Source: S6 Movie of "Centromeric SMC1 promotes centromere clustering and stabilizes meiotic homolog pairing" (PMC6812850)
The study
The authors use Mcm5A7, a missense allele of the replication helicase gene Mcm5 found in a screen for meiotic mutants, to study how homologous chromosomes pair and stay paired in early meiosis in the fly ovary. They combine fixed staining, genetics and live imaging.

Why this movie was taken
It is the mutant half of a pair; S5 Movie is the wild-type counterpart. It shows one nucleus, marked by the drawn circle, in an 8-cell cyst (the stage before meiosis starts) of a living Mcm5A7 ovariole dissected in oil. Magenta is CID::RFP, which marks centromeres. Green, seen only at the edges, is presumably Par-1::GFP, the fusome marker used in the wider view (S4 Movie); this caption does not mention it. Spinning-disc confocal, apparently projected from 12 planes 0.5 µm apart, at 25 °C. One frame every 10 s; the printed clock (min:s) runs from 00:00 to 03:20. Single panel, no scale bar.

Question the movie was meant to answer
How do centromeres behave inside a mutant nucleus over a few minutes at this stage, and does this differ from wild type?

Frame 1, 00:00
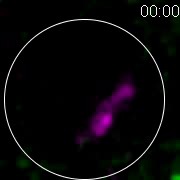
This is a germline nucleus in an 8-cell cyst, one mitotic division before the 16-cell stage at which meiosis begins. It carries four homologous chromosome pairs, so up to eight centromeres, each built on CID, the fly CENP-A, and visible here through CID::RFP. Earlier work in wild type showed that homologous centromeres come together during these premeiotic divisions, and that 8-cell nuclei make vigorous movements: microtubules and dynein pull on the nuclear envelope through SUN-KASH linkers, turning the nucleus and carrying the chromosomes with it. That motion is thought to help homologs meet. The movie asks whether centromeres still move this way when the Mcm5 helicase subunit is mutant.

At the start, the centromeres are gathered in one half of the nucleus rather than dispersed. They form an elongated array with a strong focus, a weaker one joined to it by fainter signal, and a dim extension at the opposite end. The strong focus probably holds several centromeres, paired or clustered, though the projection can overlay centromeres at different depths, so number and pairing cannot be read. The elongation could also partly reflect movement while the stack was collected. The presumed Par-1 fusome signal lies mostly outside the nucleus, in the surrounding cytoplasm. One frame cannot yet show motion.

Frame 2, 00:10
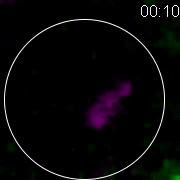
The centromeres stay together as one elongated group over these 10 s, keeping nearly the same place and axis in the nucleus, so this step shows no large rotation. The CID::RFP signal of the whole group, however, falls by about a third. The strong focus drops to roughly half its peak, the far focus dims too, only the stretch just beyond the near focus brightens slightly, and the dim extension at the near end is gone, leaving the array shorter.

CENP-A is too stably held in centromeric chromatin to be lost in 10 s, so the dimming does not mean centromeres are losing CID. The rest of the field in the wider view fades much less, so bleaching is not enough either. Probably part of the group has moved to a less well focused depth, or blurred during the stack, as chromatin flexes or the envelope is tugged; a small shift of overlapping centromeres could add to it. I would not call this unpairing. One quiet interval also cannot show that Mcm5A7 slows nuclear movement.

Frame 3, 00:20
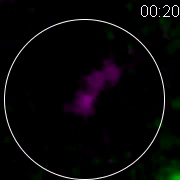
The whole centromere group has now moved together, so this mutant nucleus can still shift its chromosomes quickly. In 10 s the array travels roughly an eighth of the circle's width, sideways to its own long axis and toward the middle of the nucleus, with little change in tilt. The brightest presumed fusome signal outside the nucleus stays put, which argues against drift of the whole sample.

A sideways shift that keeps its axis is what a nucleus rolling about an axis roughly parallel to the array would produce in projection, probably driven by dynein pulling on the envelope. Because the drawn circle is fixed and depth is collapsed, a shift of the entire nucleus or collective movement inside it remains possible.

The near focus has regained a compact peak and a faint extension, while the rest forms two dimmer lumps. This recovery supports the view that the earlier dimming was rearrangement or blur, not loss of CID. The centromeres remain grouped, but pairing is still unresolved.

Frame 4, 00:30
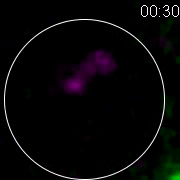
The centromeres make a second fast collective move, so the shift at 00:20 was not an isolated jump. The middle of the array travels about a ninth of the circle's width, again mostly sideways to its long axis, but now away from the middle of the nucleus. This time the two ends do not move equally: the near focus travels about an eighth of the width and the far one about half as much, so the array's tilt falls by roughly 12° while its foci keep their spacing. The brightest presumed fusome signal stays in place.

Motion of the whole group in one direction points to the centromeres being carried together, probably as dynein turns or displaces the nucleus, rather than diffusing independently. A pure roll about the array's own axis no longer fits well, because it would move both ends alike; a turn about a slightly different axis, or a roll with some swivel, would do. Translation of the nucleus also remains possible because its envelope is not labelled. These two steps show that Mcm5A7 does not abolish centromere movement here; whether it slows it needs the wild-type comparison.

The near focus is still compact, while the middle lump has dimmed and the near extension has almost vanished, probably through changes in overlap or blur. The group has not dispersed, and pairing remains unresolved.

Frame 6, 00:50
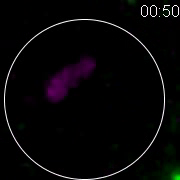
The centromeres keep moving as one group, but the direction has changed. Over the first 10 s the array mainly swivels: its far end barely moves while the near end swings, lowering the tilt by a further 10-12°. In the next 10 s the whole group moves about an eighth of the circle's width and regains that tilt. The net motion is now mainly along its long axis, led by the near end.

A roll about an axis parallel to the array, which I favoured at first, cannot produce this lengthwise travel. Probably the pull on the envelope shifts direction, so the nucleus turns about changing axes. A simple spin in the image plane would have turned the array too, and its net tilt hardly changes. Translation of the nucleus or chromatin bending remains possible.

The near focus has spread and lost its peak again, as at 00:10, probably from changed overlap or motion blur. The group stays connected, without visible dispersal.

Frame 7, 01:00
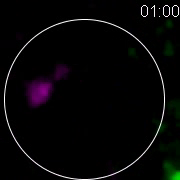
The centromeres are still being carried quickly through the nucleus, and this time the group also changes form. In 10 s the near focus moves about a tenth of the circle's width toward the nuclear edge. The far focus moves farther the same way, about a sixth, so the array shortens by roughly a quarter with little change in tilt.

The middle lump no longer stands apart. The near focus is broader and brighter, with an off-centre peak, and only very faint signal links it to the dimmer far focus. Probably the middle centromeres now lie over or beside the near ones. A turn that tips the array into depth, driven by continued pulling on the envelope, would shorten it and stack foci in projection. Chromatin flexing that really draws centromeres together would look similar, so unequal movement alone does not show that they slide independently.

The recovered brightness again argues against CID loss. Neither new clustering nor separation of the far focus is established, and the brightest presumed fusome signal stays in place.

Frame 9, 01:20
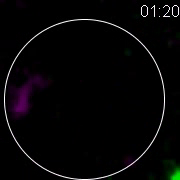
The centromeres keep being carried together toward the nuclear edge, and by 01:20 the near end lies almost against the drawn circle. In the first 10 s both foci move about a twelfth of the circle's width. In the next 10 s the far focus continues almost as fast while the near signal slows, and the array's axis steepens by roughly 15° overall. If these centromeres lie near the envelope, a turning nucleus would produce this slowing, because motion near its rim is increasingly along the line of sight. A change in the pull could do the same.

At 01:10 the near mass resolves into a compact focus with a fainter lobe beside it, which favours overlap at 01:00 over lasting new clustering. It then becomes a dim streak roughly along the edge, with the far focus still faintly joined. Probably the group is seen nearly edge-on, or blurred by movement during the stack; neither dispersal nor unpairing is established.

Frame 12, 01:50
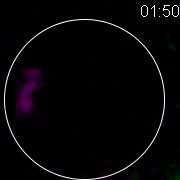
The centromeres have stopped crossing the nucleus and now linger near its edge, so visible transport in this mutant nucleus is uneven, with a pause following the fast run. By 01:30 the group has shifted less than a tenth of the circle's width along the edge, toward its far end. The near focus then barely moves through 01:50, while the dim far end swings inward and back by up to about a tenth of the width.

A nucleus that kept turning fast in the same way should carry the whole group onward, so net pulling has probably weakened, become balanced or changed axis. A slower turn could partly hide here, because motion at the rim can run along the line of sight. Local swinging then suggests chromatin flexing or tipping in depth, though the far signal is faint enough for blur to contribute. At 01:50 the array is again a connected, bent series of lumps, which supports blur or overlap rather than dispersal at 01:20.

The presumed fusome signal has largely faded from this close-up, but in the wider view of the same nucleus, S4, the branched fusome beside it shifts by only a few percent of the circle's width. The pause is therefore not lateral sample drift cancelling a movement of the nucleus.

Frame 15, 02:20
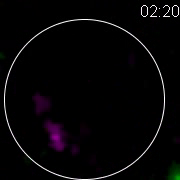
The pause ends and the centromeres are swept around the nucleus in the fastest step so far. The array stays near the edge through 02:00, resolving into three lumps, then shifts along the edge by 02:10, by up to about a tenth of the circle's width. In the last 10 s, the near mass moves about a quarter of the width and the far focus about a seventh, while the array's axis turns by nearly 40°.

Turning along the rim suggests a strong spin, unlike the earlier sideways steps, probably because dynein now pulls the envelope in a new direction. The near mass sweeps roughly twice the angle of the far focus about the circle's centre and both come inward, so a tilt in depth, or chromatin stretching, adds to it. Presumed fusome signal has reappeared and holds its place through this step, arguing against sample drift.

A dark gap now precedes the dim trailing focus, and a small spot lies ahead of the near mass. These could be centromeres separating or simply uncovered by the turn; unpairing is not established.

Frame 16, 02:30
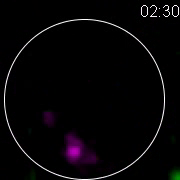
The nucleus probably keeps spinning in the same direction, carrying the centromeres further around its rim. The near mass advances about a seventh of the circle's width and the far focus about a tenth, slower than the previous step for both. Measured about the circle's centre, however, both sweep through similar angles, roughly 20-25°. That similarity supports the in-plane spin proposed at 02:20 and suggests that the pull on the envelope, probably from dynein, has lasted at least 20 s. The presumed fusome patch outside the nucleus again holds its place.

The fit to a rigid turn is incomplete: the array's axis turns only about 15°, its two main foci move slightly apart, and the trailing gap widens. Chromatin flexing or a tilt in depth could add this. The near focus is compact and bright again, and the small leading spot now probably forms a lobe joined to it, so its earlier isolation was not a lasting separation. The far focus is smaller and fainter, and whether it has separated from a partner remains unresolved.

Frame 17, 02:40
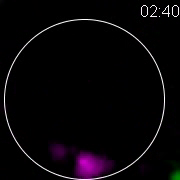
The mutant nucleus probably keeps turning in the same direction, but the centromeres no longer travel as a rigid in-plane set. The array's axis turns by about another 30°, now lying nearly along the rim. The far focus moves about a fifth of the circle's width and the near peak only about a tenth, so the far focus sweeps roughly 35° about the centre and the near one little more than 10°. The group also shifts outward, and its main foci come about a quarter to a third closer.

A continued spin with a tilt in depth fits this, probably as the dynein pull changes axis. The total CID::RFP signal rises by more than half in this step while other nuclei in the wider view fade, which CID loading could not do in 10 s; the group has most likely turned into a better focused depth. Nuclear translation or chromatin flexing could add to the change in spacing. The nearby presumed fusome patch stays put, against sample drift.

The trailing gap narrows and contains very faint signal, so its widening at 02:30 was not progressive separation. The near mass is broader as well as brighter, probably from overlapping lobes. Pairing remains unresolved.

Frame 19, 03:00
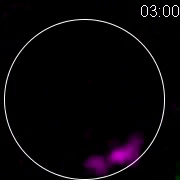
The mutant nucleus probably keeps spinning in the same direction, and its centromeres again travel almost as a rigid set. The first 10 s are slower, with the foci sweeping roughly 10-15° about the circle's centre. In the next 10 s both move about a sixth of its width, sweeping 20-25° each, while the array's axis turns about 30°. The foci draw only slightly closer, so the tilt or flexing inferred at 02:40 now contributes less.

The presumed fusome signal dims and almost leaves this close-up, but the wider view of the same nucleus shows the fusome itself nearly still, so sample drift does not carry the centromeres, and drift alone could not turn the axis anyway. The axis has now swung roughly 120° since 02:10, suggesting that dynein's pull on the envelope has kept one direction for about 50 s.

The far focus is brighter and faint signal bridges the gap, which weakens the idea of lasting separation from the group. The near mass extends as a bent chain toward the rim, but pairing is still unresolved.

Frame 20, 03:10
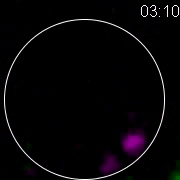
The mutant nucleus probably keeps spinning in the same direction but more slowly, as it did between 02:40 and 02:50, so the pull from dynein seems to vary in strength without reversing. The near peak moves about an eighth of the circle's width and the far focus about a twelfth, sweeping roughly 15° and 10° about the centre, against 20-25° in the previous step. The axis between them turns by another 20-25°.

The near mass contracts from a bent chain into one rounded, less bright focus. Much of the roughly 40% increase in spacing between peaks comes from this change in shape, as the middle of the whole mass moves less than its peak. The group's total CID::RFP signal falls by about two fifths, far more than that of other nuclei in the wider view. Part of the chain has therefore probably tipped out of good focus or blurred during the stack, perhaps with some overlap in depth, so this is not evidence of new pairing.

The gap before the trailing focus is dark again. Because it has repeatedly opened and filled, changing orientation or flexing explains it better than progressive separation. A very faint spot ahead may be the chain's former tip, but is too weak to identify.

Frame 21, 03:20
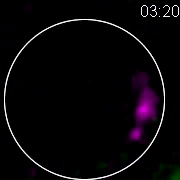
The mutant nucleus probably speeds up again in the same direction, so the slowing at 03:10 was brief. The near peak moves about a fifth of the circle's width and the far focus a quarter, but both sweep just over 30° about the centre and their axis turns nearly 30°. This is close to a rigid spin, probably driven by dynein; the roughly one-fifth shortening suggests some tilt or flexing. The presumed fusome outside stays put, against drift.

The rounded near mass opens into a chain again, with a dim leading lump where the faint spot from 03:10 would have been carried, and the group regains most of its brightness. That favours blur or a change of depth at 03:10 over new pairing. Faint signal again bridges the trailing gap.

Since 02:10 the axis has turned nearly half a circle. This Mcm5A7 nucleus therefore still moves its centromeres vigorously, with one clear pause, as one group without lasting dispersal. Its centromere group moves on average about a tenth of the circle's width per 10 s, the same as in the single wild-type nucleus of S5, so this pair shows no loss of speed; more nuclei would be needed to exclude a moderate one. Pairing cannot be read here.

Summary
In fly germline cysts, dynein and microtubules turn nuclei before meiosis and help homologs meet; in wild type, centromeres then move at about 300 nm/s on average (PMC7140621). In this Mcm5A7 nucleus the centromeres, marked by CID::RFP, form one elongated group that is carried around the nucleus. After a quiet first 10 s, the group shifts in fast steps (00:10-00:30), swivels and changes direction (00:30-00:50), then runs to the nuclear edge by 01:20. It lingers there until about 02:00. From 02:10 to 03:20 it sweeps round to the opposite side, its axis turning nearly half a circle in one direction at varying speed. The best reading is a turning nucleus that changes axis, with dynein as the probable motor, though neither envelope nor motor is labelled. The wider view S4 contains this nucleus (this clip starts at its 02:30): the fusome there stays within about 5% of the circle's width, so drift is not the cause, and after the clip ends the centromeres go on round the rim in the same direction for more than half a lap. Foci dim, merge and reappear through depth, overlap, blur or chromatin flexing, but the group never lastingly disperses.

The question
The movie answers partly. In this mutant nucleus the centromeres move vigorously and mostly together, with one clear pause. The steps at 00:20 and 00:30, and the sweep from 02:10 to 03:20, show this best; 01:30-02:00 shows the pause. Mcm5A7 therefore does not abolish premeiotic centromere movement here. Against the wild-type nucleus of S5, no difference in speed is seen: in both, the centromeres' middle moves on average about 10% of the circle's width per 10 s and at most about 26%, and both include slow intervals. That is one nucleus each, in projection, and assumes the two movies share a scale, so a moderate change could be missed. The clip also catches a lively period: in the preceding 2.5 min in S4 the same nucleus moved about 6% per 10 s. The wild-type nucleus more often shows small foci well apart from its main cluster, but pairing cannot be read in either, because all centromeres carry the same label and depth is collapsed.

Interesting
1. Movement is episodic: a pause of about 30 s precedes roughly 70 s of turning in one direction. Pulling forces may balance, then become dominated by one side. I am confident that projected movement pauses, less so that turning stops, because slow motion at the rim can run along the line of sight. Image microtubules, dynein and the envelope together, and compare dynein or SUN-KASH depletion.

2. The centromeres stay in one part of the nucleus and lie near the rim from 01:20, except for an inward swing at 02:20-02:30, which suggests attachment to the envelope. Their total signal is low at one side and roughly doubles between 02:20 and 02:40 while other nuclei fade, and it dims again when the group returns to that side later in S4. A spin axis tilted to the image plane would explain this. Confidence is moderate, since the circle is only drawn. Label lamin or the KASH protein and measure centromere-envelope distance in three dimensions.

3. The gap before the trailing focus opens and fills repeatedly from 02:20, while that focus keeps following the rest. A flexible chromatin link, or shared envelope anchoring, could hold it. Confidence is low, because tilt or blur could also do this. Faster volumetric imaging with chromosome-specific centromere labels would identify the focus and show whether the spacing really changes.

